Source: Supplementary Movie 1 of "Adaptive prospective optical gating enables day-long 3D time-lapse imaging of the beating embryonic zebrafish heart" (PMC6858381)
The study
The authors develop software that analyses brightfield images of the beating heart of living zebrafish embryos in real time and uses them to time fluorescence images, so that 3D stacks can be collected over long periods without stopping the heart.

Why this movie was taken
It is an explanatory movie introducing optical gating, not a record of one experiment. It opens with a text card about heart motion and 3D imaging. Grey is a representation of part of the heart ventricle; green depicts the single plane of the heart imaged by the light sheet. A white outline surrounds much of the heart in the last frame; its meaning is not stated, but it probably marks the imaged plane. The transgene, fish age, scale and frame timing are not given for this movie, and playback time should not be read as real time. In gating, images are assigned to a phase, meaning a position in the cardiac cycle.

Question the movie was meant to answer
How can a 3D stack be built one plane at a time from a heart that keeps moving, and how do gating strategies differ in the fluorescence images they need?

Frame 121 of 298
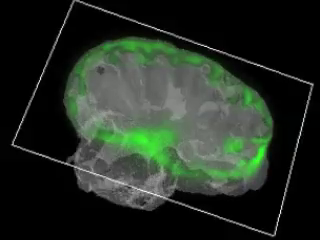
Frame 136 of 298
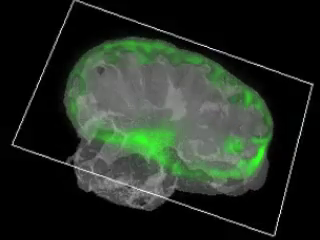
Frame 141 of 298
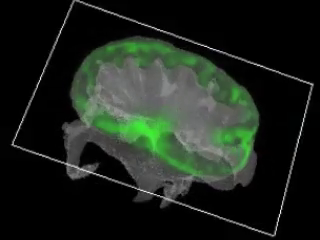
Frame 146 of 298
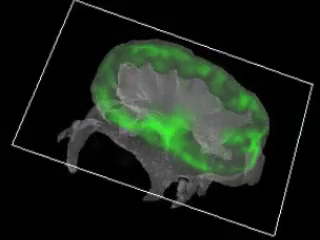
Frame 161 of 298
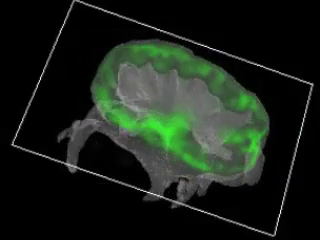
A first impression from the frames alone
Late in the beat the ventricle mostly swings as a body: a mid-wall landmark moves with both ends. Seen: between mid-ejection (141) and near end-systole (146-147), the end opposite the island, the Y-shaped wall patch and the island end all shift the same way along the chamber. By eye the three shifts shrink from the opposite end to the island end. The same graded shift is visible across other beats (172, 189, 130, 147 in phase order), though these are probably replays. Inference: a common displacement with a small gradient fits whole-heart translation plus a few percent of residual shortening. My earlier notes left swing and a travelling contraction wave equally open; this favours swing for the late part. The earlier, island-first inward motion could still be regional contraction. Gating consequence: a chamber of nearly constant size is not a stationary chamber, so a size-based trigger in this window would put different cells in the sheet.

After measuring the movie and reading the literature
Ventricle squeezes first, then shifts bodily while small
In one looped picture sequence of a zebrafish ventricle, the end of the squeeze is followed by a shift of the whole chamber by about 5% of its length with little change of size, so what looked like one late swing is two motions in turn.

The reader saw both ends of the labelled ventricle and a Y-shaped wall patch move the same way between frames 141 and 147, most at the far end, and took this as one late swing of the chamber.

The tests that would settle it cannot be run here: removing rigid motion in 3D, following tissue through the sheet, imaging the atrium, and a second heart. What follows is one heart, one plane and one 15-frame loop; the other beats are replays.

The net movement is there. All 257 tracked wall points (of 279 candidates) move towards the island end, by 17.3, 14.6 and 11.1 pixels in the far, middle and island-end thirds. The frame box and a grey strand do not move, so the view is fixed.

It is not one motion. From 141 to 143 the far end moves 9.2 pixels while the island end stays (-0.2), the chamber shortens by 7.5% along and 8.5% across, and rigid motion explains only half the displacement. This contraction supplies the gradient the reader noticed. From 144 to 147 all 257 points again move one way, by 8.4 pixels on average, about 5% of the chamber's length, but the gradient is reversed. The cleanest swing is 143 to 145, where rigid motion explains 97%. By 145 to 147 it explains only 65%, as the chamber lengthens.

Several measurements limit this. The green outline area is steady from 144 to 147, but in the green-free section the grey silhouette is still falling by about 3% at the matching stage, so constant size is approximate and the reader's later end-systole may be right. Grey landmarks shift by 4-7 pixels, not all like the green wall. Direct matches from 141 were poor at the far end, 0.63-0.73, so tissue crossing the sheet remains possible. Frames are uneven and probably blended. Movie 9 could not test the effect.

The seen part is the change from strain to low-strain shift. The cause is untested, and a contraction-relaxation wave may contribute.

Figs 1 and 2, the legends and the text passages I read do not report this. Figs 3-6 concern other experiments by caption and were not viewed. The gating compares images rather than chamber size, so the suggested size-trigger failure does not concern it. The nearest paper opened, PMC8284633, shows regional wall velocities and turning vectors in seven 3 dpf fish. What is left as new is the timing of the low-strain shift in one heart, which is a modest case of familiar whole-chamber motion; one likely paper could not be opened.

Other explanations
1. One late swing with a small residual-shortening gradient over 141-147 (the reader's version). For: 257 of 257 points move one way and translation explains 86%. Against: 141-143 is half deformation and the gradient reverses after 144. Likelihood 0.1.
2. Travelling contraction and relaxation wave without body motion. For: island end moves in first (139-141), far end next (141-143), island end extends first (145-147, rigid only 65%); grey parts move unequally. Against: 143-145 moves all thirds by 6.5-7.5 px at -0.5% lengthwise strain. A mixture remains open. Likelihood of wave alone 0.2.
3. Different tissue entering a fixed sheet. For: single lab-fixed plane; long-step correlations from 141 fell to 0.63-0.73 at the far end and 0.78-0.90 at the island spot. Against: most other patches held 0.83-1.00 over that span, and every kept chain passed 0.85 per step (which selects good matches). The grey silhouette moves too, but may come from the same data. Through-plane motion is untested. Likelihood as main cause 0.15.
4. Camera, view or stage movement. Against: box and leg fixed. Likelihood below 0.03.
5. Frame blending or phase-registration error. For: uneven steps, ghosted 148; the blend test could not separate blending from smooth motion. Against: same order in the separately resampled green-free section. Likelihood 0.1-0.15.

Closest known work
Nearest: PMC8284633 (opened). 3 dpf zebrafish ventricle, n = 7, four segments. Same: regional timing and turning motion vectors; contraction strongest near the apex and said to propagate from it, relaxation strongest near the atrium. Differs: velocities there are not split into rigid motion and strain in the passages read. The apex is not labelled in this movie, so the direction of the sequence cannot be matched to theirs. Left as new: only the timing of a low-strain shift of the chamber, in one heart.
PMC13312083 (passages): nuclear tracking to isovolumic relaxation, local area ratio in local coordinates; translation itself not reported in passages read.
PMC10283270 (passages): displacement of representative cells; no rigid fit seen.
PMC4263077 (passages): optical gating review; slices need the heart in the same position, so the practical consequence is already understood.
PMC5679653, PMC5330030, PMC7677892: search openings only; ventricle registration, atrioventricular plane motion, pericardial constraint. PMC6538350: not available, and could contain the closest result.

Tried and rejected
First patch tracking used a 14 px window that clipped the far-end and Y-patch shifts (Y patch 11.6 px along at 145, then clipped); replaced by chained tracking. Threshold-25 green masks broke open and were discarded; threshold-15 area at 138 also discarded because the outline opened. The blend test was uninformative. Movie 9: 27-71 of 182 patches survived seven stored steps, median shifts 1.5-5.2 px, wall not separable from blood, no conclusion. Replays gave the same numbers to about 0.5 px but are not replicates. A claim of a strict constant-size plateau was dropped because the grey silhouette is still falling.

